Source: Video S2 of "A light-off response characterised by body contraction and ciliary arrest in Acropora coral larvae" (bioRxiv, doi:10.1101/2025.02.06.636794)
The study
The authors expose planula larvae of the reef-building coral Acropora millepora, 5-7 days after fertilisation, to changes in white light. They record free swimming, body shape, cilia and the water flow made by the beating cilia. The larvae have no eyes.

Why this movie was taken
It is an example from the tethered-larva recordings. One larva is held on a glass suction micropipette (entering from the right) in a dish of seawater at 27 °C, under a stereomicroscope. The water contains 1 µm beads as tracers of water movement. Constant dim red light (>610 nm) is used for imaging; a white LED from one side is the stimulus. The label "Light ON" or "Light OFF" gives the LED state; in OFF only red light remains, so image brightness may change with the lighting itself. The white light is on for the first 5 s. A clock is printed with "Light OFF" (01:13 in the last frame), probably min:s since dimming. Single greyscale panel, real-time playback. Scale bar 500 µm.

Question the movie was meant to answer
Does the larva's body shape, or the water movement around it, differ between bright and dimmed light, and if so how and when?

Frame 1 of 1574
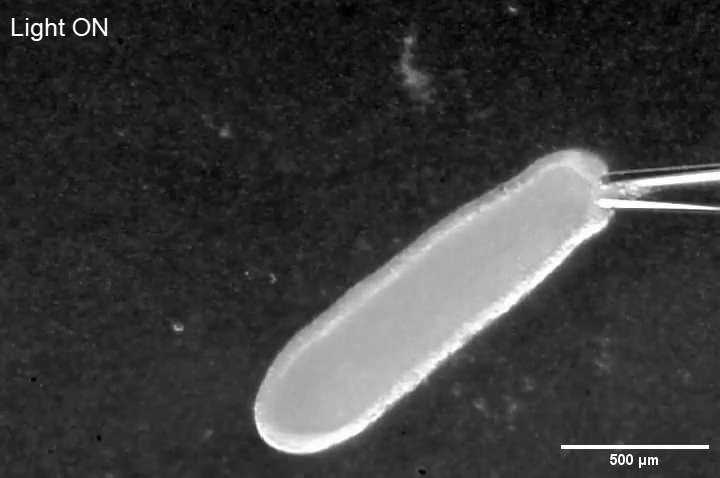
The planula is a two-layered, ciliated swimmer with no eyes. The paler outer rim is ectoderm, whose cells in coral planulae each carry a cilium; the denser, uniform core is endoderm, which in *Acropora* is rich in maternal lipid. Normally the ciliary beat drives the larva through the water, usually aboral end first. Slower shape changes come from contractile epithelial cells, which can shorten or lengthen the body against its incompressible contents, probably coordinated by a diffuse nerve net. Light must be sensed by photoreceptive cells or opsins dispersed in the tissue, though which ones act here is unknown.

Holding one end on the pipette separates these two effectors. Cilia that can no longer propel the body push water past it instead, so bead movement reports their beating, while the free end can still bend, shorten or extend. Dimming will test whether either one responds to the loss of light.

Under white light, the larva is now elongated and nearly straight, about 1.4 mm long and 0.4 mm wide, with smooth flanks and a rounded free end, so no strong contraction or bend is evident. Individual cilia are not resolved, and a single frame cannot show flow. Which end is oral is also unclear; the brighter flank may simply face the lamp.

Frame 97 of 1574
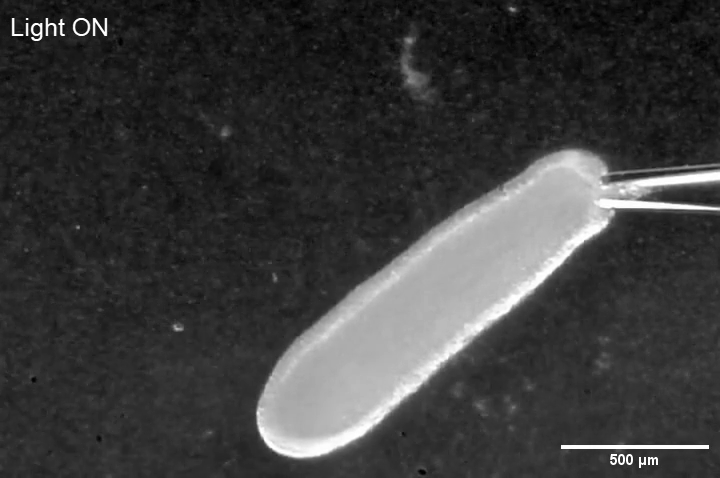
Through almost all of the white-light period (about 4.8 s, if the clock implies 20 frames per second), the planula holds its elongated posture. Its length and width stay essentially constant, with no contraction wave or local constriction along the flanks. The contractile epithelium is therefore probably keeping a steady low tone, giving a stable baseline for judging any shape change after dimming.

The free end does drift slowly sideways, by only about 10-15 µm, while the held end stays put. Slightly unequal ciliary thrust on the two flanks could pivot the body this way, as could a very weak bend or slippage at the pipette; the frames cannot separate these.

Steady posture does not mean idle cilia. The suspended beads stream past the larva throughout: beside the inner flank and beyond the free end they move away from it at about 70-90 µm/s, and off the opposite flank they move outward at about 90-100 µm/s. A larger particle travels some 0.6 mm outward among them. Beating cilia probably drive this recirculating current. Water right against the body moves too fast to follow here, so the direction of the beat itself is not shown.

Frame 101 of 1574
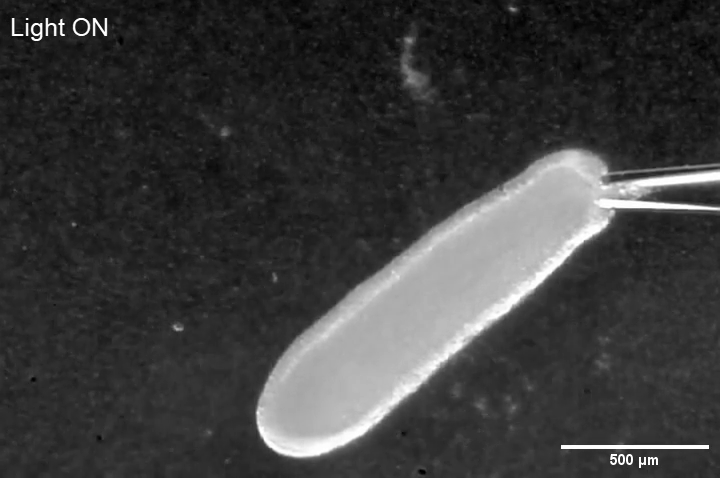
The planula holds its posture to the end of the 5 s of white light. Over these four frames (about 0.2 s), its length, width and rounded free end match the previous view, and neither flank shows a contraction or bend. The slow sideways drift of the free end is too small to detect over so short a time. The contractile epithelium has therefore started no visible shortening, and this is the shape to compare with once the light dims.

The water is still moving. A small bright particle well beyond the free end travels outward at roughly 110 µm/s, while larger ones on the dish stay put. It goes the same way as the finer beads around it, so it is carried by a broad current and not swimming on its own. The cilia are therefore probably pumping steadily up to the moment of dimming, which gives a flow baseline as well as a shape baseline.

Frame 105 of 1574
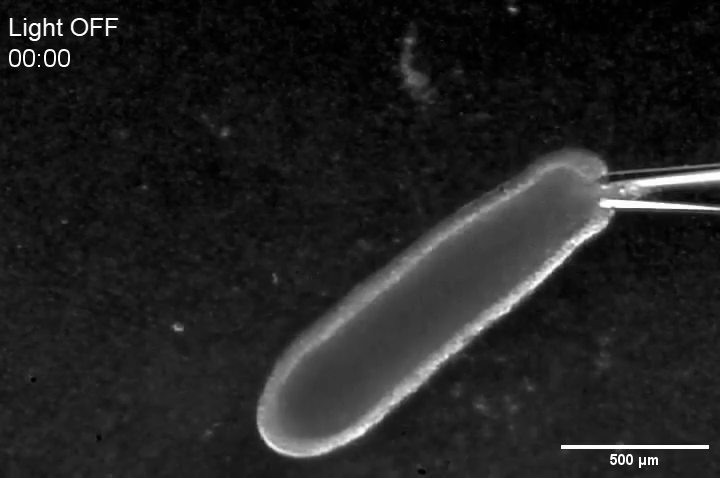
The planula has just lost its white light, but about 0.2 s later neither the contractile epithelium nor the body posture shows a response. Length, width and the rounded free end match the last lit view, with no new constriction or bend along either flank. The core's abrupt darkening is a change in illumination, because it is complete in the first dimmed frame while the outline stays fixed. It does not show that the endoderm changed.

This interval is short for a whole-body response. Light-sensitive cells may already be registering the drop, but in animals generally an opsin signal must pass through a second-messenger cascade, and here probably on to neurons or neighbouring epithelial cells, before effectors change. Nothing in these frames shows that signalling.

The cilia have not stopped either. Across the step the beads keep moving away from the inner flank and free end in the same direction, at a speed that is unchanged as far as so short a comparison can tell. A modest rise or fall in beating would be missed, but an immediate arrest is ruled out.

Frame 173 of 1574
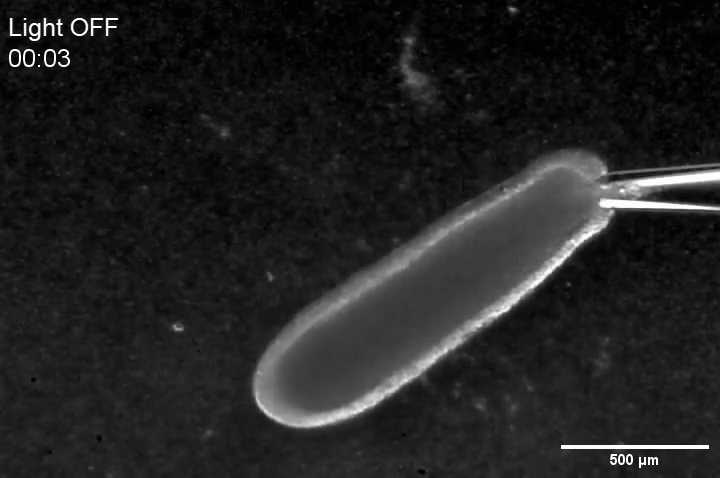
The planula has begun to bend, its first clear change of shape, about 2.5-3 s after dimming. It kept its lit posture until about 2.6 s. The free end then swung roughly 100 µm toward the flank with the broader, dimmer rim, mostly in the last half-second, far faster than its drift under white light.

The part beside the pipette scarcely moves while the far half deflects, and the opposite flank is now gently convex. This suits bending better than a rigid pivot or slippage. Contractile epithelial cells are probably shortening along the inner flank, but unequal ciliary thrust on a soft body could contribute. Length changes little, so this is not a whole-body contraction.

The delay leaves time for phototransduction and spread through a nerve net or epithelium, but one bend could be spontaneous. Meanwhile the cilia keep pumping: for about 3 s the beads stream away from the inner flank at some 60-70 µm/s, only slightly slower than under white light. The current beyond the free end weakens only once the bend begins. Contraction therefore starts before any ciliary arrest.

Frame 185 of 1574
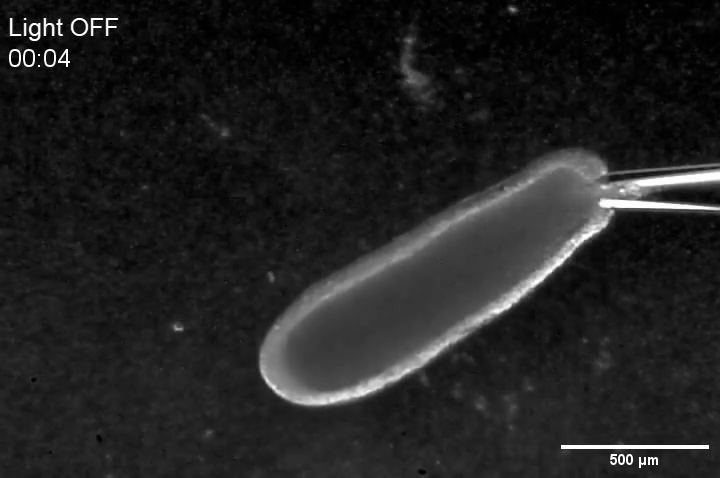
The planula's bend deepens and then slows, and the body may be starting to shorten. Over about 0.6 s, the free end swings another 75-80 µm in the same direction, at roughly 200 µm/s in the first 0.2 s and more slowly after that. The inner flank is now slightly concave at mid-body, while the outer flank arches and the held end stays put. This strengthens the case for a true bend.

The free end also comes about 4% (some 50 µm) closer to the pipette, more than the slight added curvature alone should produce. Contractile epithelial cells have therefore probably shortened most on the inner flank, with modest shortening elsewhere. Tilting out of the focal plane could mimic this. Fast movement that then slows fits active contraction working against the elastic tissue and incompressible core, but unequal ciliary thrust is not excluded.

The current changes with the bend. Beyond the free end, the beads stop moving away and begin to move toward the larva at tens of micrometres per second. Because the turn coincides with the swing of that end, the bending body is probably re-aiming its ciliary current; the cilia need not have reversed their beat.

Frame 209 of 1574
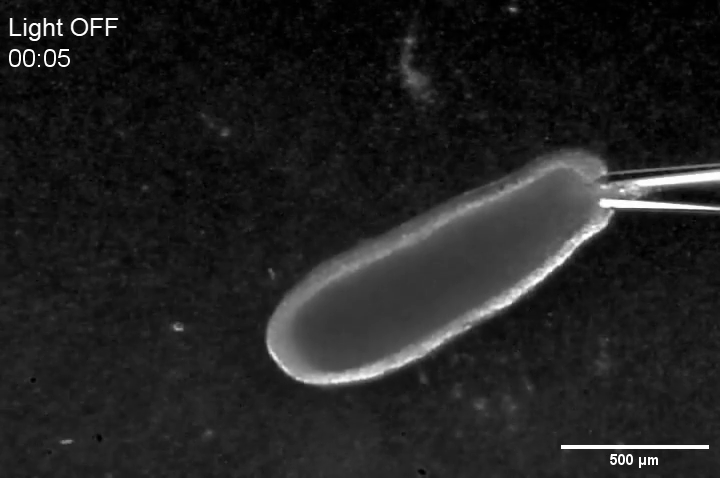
The planula keeps bending and shortening, now more slowly. Over about 1.2 s its free end moves another 70-75 µm in the same direction, at roughly 120 µm/s for the first 0.2 s and about 40-50 µm/s afterwards. This continued deepening, without recoil, suggests sustained contraction rather than a twitch. The outer flank turns most sharply in the part nearest the pipette, while the far half swings with it.

The free end is also about another 3-4% closer to the pipette, and the far half looks slightly plumper. Contractile cells around much of the body are probably shortening it, displacing the incompressible core sideways; out-of-plane tilt remains possible.

An elongated particle enters well beyond the free end and travels toward the larva at roughly 400-550 µm/s. The fine beads around it move the same way, at about 150 µm/s over a broad field, and those off the outer flank stream outward at up to 180 µm/s. So the particle rides a real current toward the free end, too fast and too wide to be caused by the slower retreat of that end. The cilia are therefore probably still beating strongly 5 s after dimming.

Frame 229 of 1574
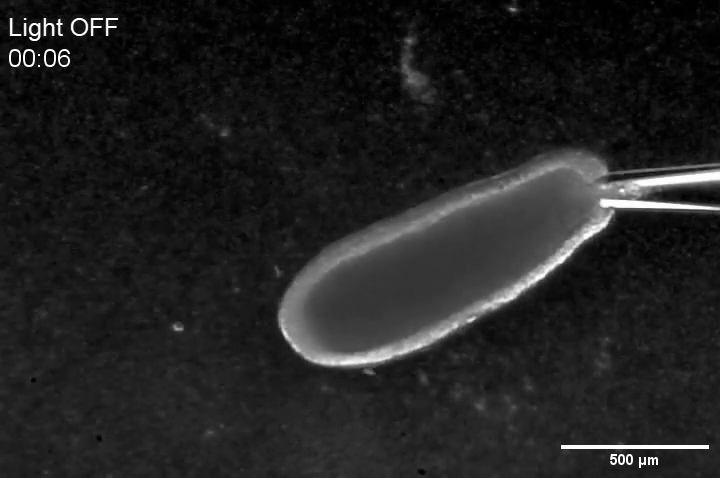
The planula continues to contract, bringing its free end about 65 µm (5%) closer to the pipette in 1 s. That end also swings another 55-60 µm toward the inner flank, mostly in one burst of roughly 100 µm/s, then slows to about 30 µm/s while retraction continues. Contractile cells probably keep shortening around the body, with stronger pull on the inner flank driving the bend. The broad, rounded far half fits a displaced incompressible core, though tilt could still add to the apparent shortening.

The elongated particle seen earlier now crosses about 1 mm in 1 s, faster than before, to pass the free end close beside the outer flank. Fine beads there also move toward the held end at around 1 mm/s, and farther out they approach the free end at 100-180 µm/s, so this is ciliary inflow running from free toward held end. Such flow would normally propel the planula free end first, so that end is probably aboral, the leading end in coral planulae generally (PMC3515558). The cilia are still pumping strongly more than 6 s after dimming, while the body is already contracting. Water this close to the body could not be followed under white light, so a change in beat strength remains unknown.

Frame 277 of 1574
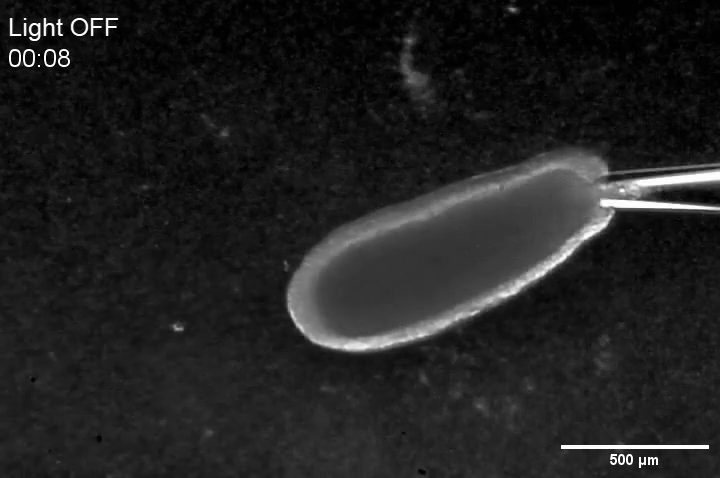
The planula's shortening appears to level off while its bend deepens slowly, suggesting that contraction is giving way to a held, shorter posture about 8 s after dimming. Over 2.4 s, the free end comes about 40 µm (3-4%) closer to the pipette, nearly all in the first 1.2 s. It then keeps that distance but continues swinging toward the inner flank, without recoil. Altogether, the planula is nearly a fifth shorter than under white light, unless tilt contributes. Contractile cells around the body are probably near a balance with the stretched epithelium and incompressible core, while the inner flank still shortens a little more.

The cilia still pump while the length is held: beads approach the free end at roughly 100-180 µm/s and stream off the outer flank at about 120-180 µm/s. The creeping particle beside the free end moves only about 35 µm, broadly following the retracting end, so it is probably held near the larva or caught in mucus and is a poor gauge of this current.

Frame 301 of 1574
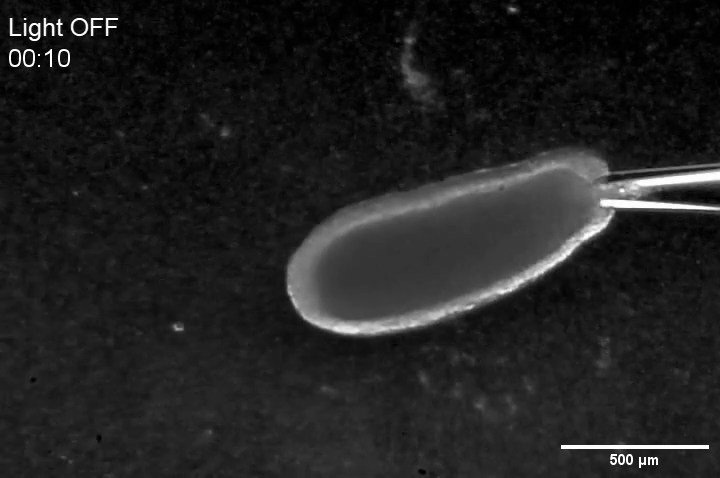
The planula is still bending, and faster than in the preceding interval, while its length barely changes. At about 10 s after dimming, the two actions have therefore partly separated. The free end pauses for about 0.2 s, swings toward the inner flank at roughly 80 µm/s, then continues at about 50 µm/s and slows slightly. It covers some 50-70 µm in 1.2 s. Any further shortening is only about 1%, near the limit of measurement.

Contractile cells around the body are probably holding the shorter length while those on the inner flank contract further. The pause and burst, seen earlier too, suggest repeated activation rather than one contraction slowly running down, although uneven ciliary thrust could also produce steps. My earlier suggestion of a balance being reached now applies to length, not to the bend.

Beads still approach the free end and stream off the outer flank at about 100-120 µm/s, so the cilia keep beating through this second phase of bending. The outflow from the outer flank is now weaker than at its peak a few seconds ago.

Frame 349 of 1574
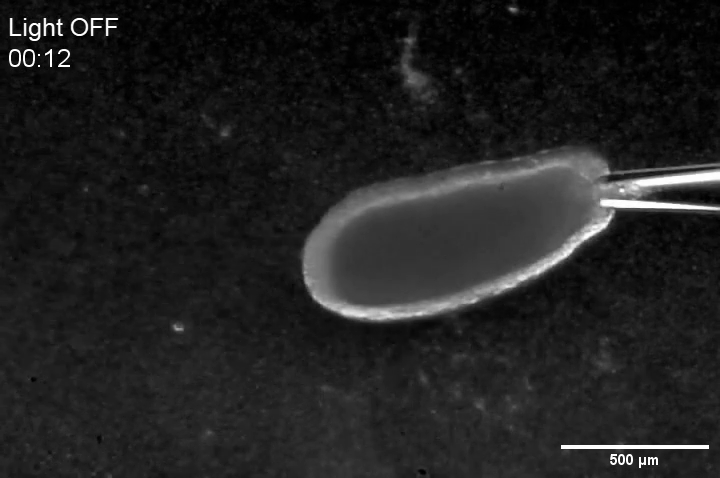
The planula starts shortening again after a pause of a few seconds, so the apparent length plateau was temporary and not a settled balance. For roughly the first 1.6 s, the free end keeps swinging toward the inner flank by about 45-60 µm, slowing as it goes, while its distance from the pipette barely changes. It then nearly stops swinging and retracts about 50 µm in 0.8 s, at 60-70 µm/s, making the larva some 4-5% shorter.

Bending and shortening thus take turns as well as overlapping. Contractile cells on the inner flank probably pull first, followed by a more even contraction around the body that draws the end back along its axis. A new round of nervous or epithelial activation would explain the abrupt restart, although tilt could exaggerate the shortening. Ciliary thrust could help swing the end, but explains axial retraction less well.

The current is becoming uneven. Beads approach the free end at roughly 200-350 µm/s, faster than before, while the outflow beside the outer flank falls from about 105 to 65 µm/s. Some cilia may be slowing while others still pump, though the turning body also redirects the flow.

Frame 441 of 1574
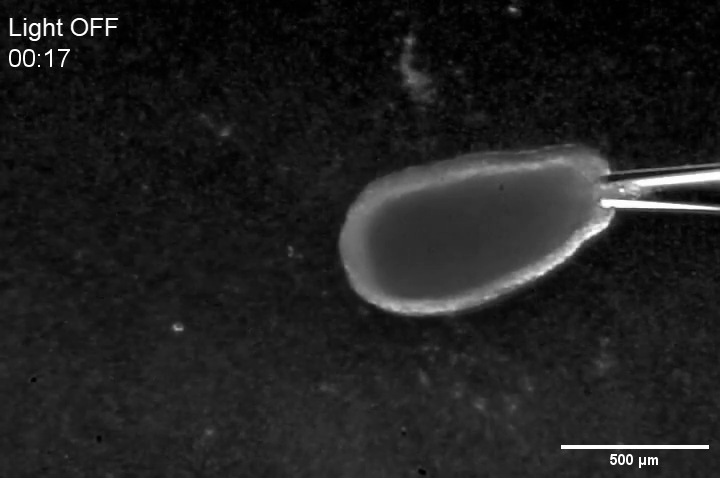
The planula goes through its largest shortening so far, then stalls about 17 s after dimming. Its free end retracts about 120 µm along the body axis, at roughly 45 µm/s for the first 2.3 s, slowing until it nearly stops in the last 0.8 s. Bending continues only slowly, so contractile cells are probably now shortening fairly evenly around the body.

The larva also widens by roughly 10%, giving a body about 0.9 mm long and 0.5 mm wide, against 1.4 by 0.4 mm under white light. That trade roughly conserves volume, so real contraction around an incompressible core explains the change better than tilt. The stall could be a mechanical limit or another pause.

The ciliary current is weakening at the same time. Beads approach the free end at about 120-220 µm/s, and those off the outer flank now creep outward at only about 50 µm/s, a quarter to a third of their peak. The retreating end moves more slowly than the approaching water, so pumping by cilia must still supply most of that inflow. Weaker beating is the likely reason for the decline, although the shorter body also offers less ciliated flank in view.

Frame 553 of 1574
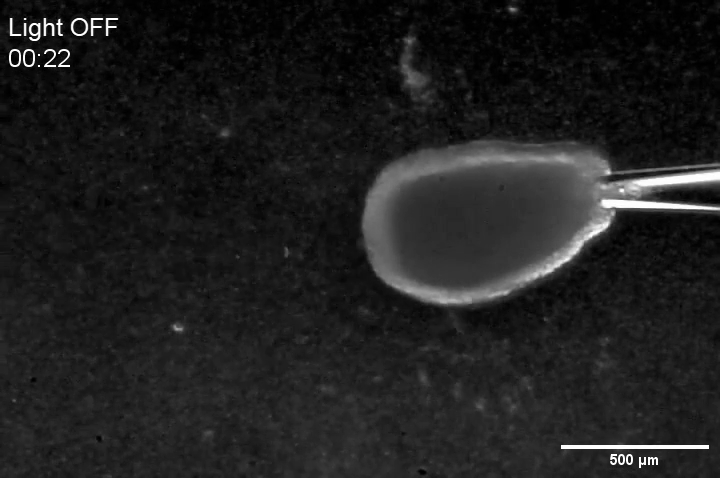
The planula resumes contracting after the stall, showing that it had paused and not yet reached a mechanical limit. Its free end stays almost still for about another second, then retracts at roughly 30 µm/s and slows steadily, stopping in the last second. The total is nearly 80 µm, leaving the larva about 0.83 mm long, some 40% shorter than under white light, with a slow further swing toward the inner flank.

The far half widens by about 5%, which again roughly conserves volume. Contractile cells around the body are therefore probably pulling fairly evenly against the fluid-like core. Restart followed by decay repeats the earlier pattern, suggesting intermittent activation. The smaller, slower step could mean mounting resistance or a weaker drive. No relaxation follows, so the shape change so far is a sustained, ratchet-like shortening.

The water slows further: inflow toward the free end falls from about 150 to 80 µm/s, and beads off the outer flank move at only 30-45 µm/s. Ciliary pumping is therefore probably fading over tens of seconds, without the sharp stop that a simultaneous arrest of all cilia would give.

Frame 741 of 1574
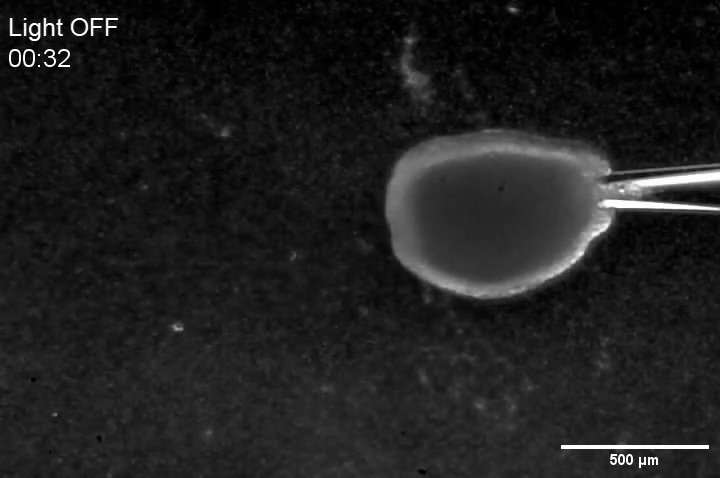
The planula is still contracting more than 30 s after dimming, but it now creeps rather than steps. Over about 9.5 s its free end retracts some 60-75 µm, at about 5-15 µm/s and slowest in the last 3 s, without a full stop or any relaxation. The larva is now about 0.76 mm long, roughly 45% shorter than under white light. Contractile cells therefore probably keep up their drive, with little left to gain against the stretched epithelium and displaced core.

The body widens by several percent, which again roughly conserves volume. The inner flank, earlier slightly concave, now bulges outward and the free end becomes blunter. Shortening all round is thus absorbing the early bend into a squat, rounded body. Slight unevenness in the free-end outline may be ectoderm crowding as its length is lost.

The fine beads still approach the free end, at about 60-80 µm/s, while those off the outer flank barely move, at under 30 µm/s. One small particle near the free end drifts only about 20 µm and so misses this current. Some cilia probably still pump, but far more weakly than in the first 10 s of darkness.

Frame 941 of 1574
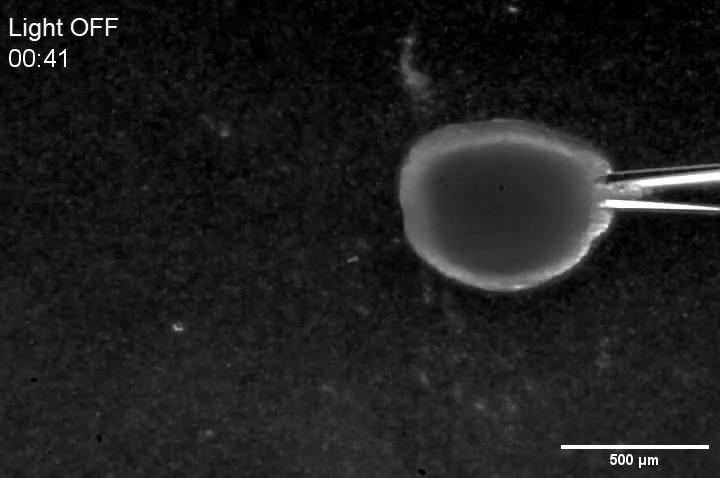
The planula keeps contracting about 40 s after dimming, but only in small steps. Its free end retracts roughly 10-20 µm in the first 1.6 s, almost stops for about 5 s, then creeps back at a few micrometres per second, while the body keeps tilting slowly toward the inner flank. The larva is now about half its length under white light. It barely widens, but its tapered shoulders near the pipette fill out, so the core is probably redistributed into a nearly round body that leaves little room for further shortening.

The last steady inflow dies in this interval. Beads approach the free end at about 75 µm/s until 36 s, at about 45 µm/s by 38-40 s, and hardly at all by 42 s. The small particle off the free end comes loose late in this decline and is carried toward the larva at up to about 80 µm/s. Because the slowing reaches the whole field off the free end while the body hardly changes shape, the driving cilia have probably stopped or nearly so. A ciliary arrest fits other *Acropora* larvae, which slow to a minimum 30-40 s after a light drop (PMC7572417), but individual cilia are not resolved here.

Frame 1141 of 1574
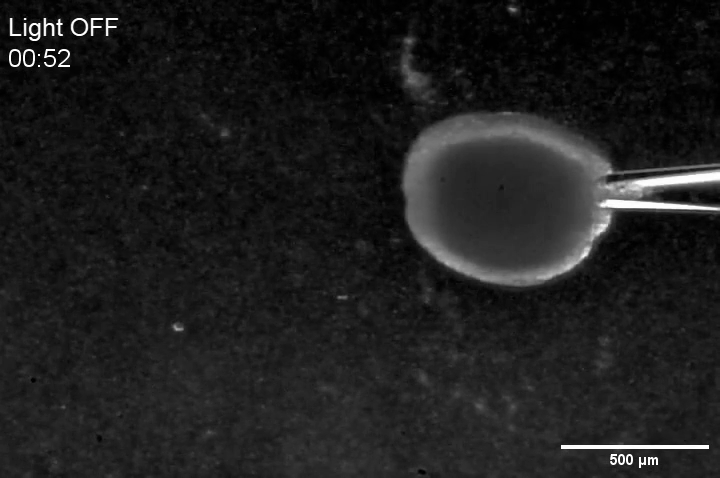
The planula has nearly reached the end of its shortening about 50 s after dimming, and it holds the contracted form. Over about 10 s its length hardly changes: the free end edges outward by about 10 µm between 45 and 49 s, then retracts by about 15 µm. The larva is now about 0.7 mm long and 0.6 mm wide. Its contractile cells are probably maintaining tone, with small fluctuations, against a nearly rounded core. The far body still creeps toward the inner flank; slightly uneven contraction or slow pivoting could cause this.

The strong current has gone. A remnant of about 45 µm/s still runs toward the larva beside the inner flank and fades to about 20 µm/s, probably from a few cilia or from water still coming to rest. Elsewhere the beads share a slow outward drift of 20-30 µm/s. The elongated particle off the free end loses its inward motion, turns and joins that drift, so its turn marks the end of the inflow and not a swimming microbe. Most cilia have therefore probably stopped, although the movie shows this only through the water.

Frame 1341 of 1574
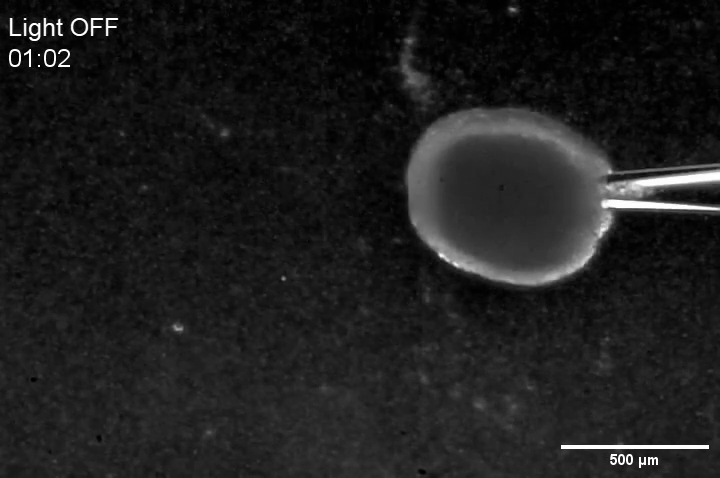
The planula holds its contracted form a full minute after dimming, with no clear relaxation, so its contractile cells are probably maintaining tone and not adapting to the dark. Its length hardly changes for about 6-7 s, then the free end retracts roughly 10-15 µm in the last 3 s, leaving the larva about 2% shorter. The inner flank bulges outward by about 10 µm while the far part of the outer flank flattens, suggesting that slightly uneven contraction still shifts the core sideways. Small bright points appear along that flattened ectoderm, possibly fine folds or crowded cells catching the light.

No organised current remains around the larva. Beads near it and far from it drift together at about 20 µm/s or less, and the particle off the free end moves away with them, about 200 µm in 10 s. Motion this uniform is probably residual or background drift in the dish; ciliary pumping would be strongest at the body surface. The cilia therefore probably stay arrested while the contraction is held.

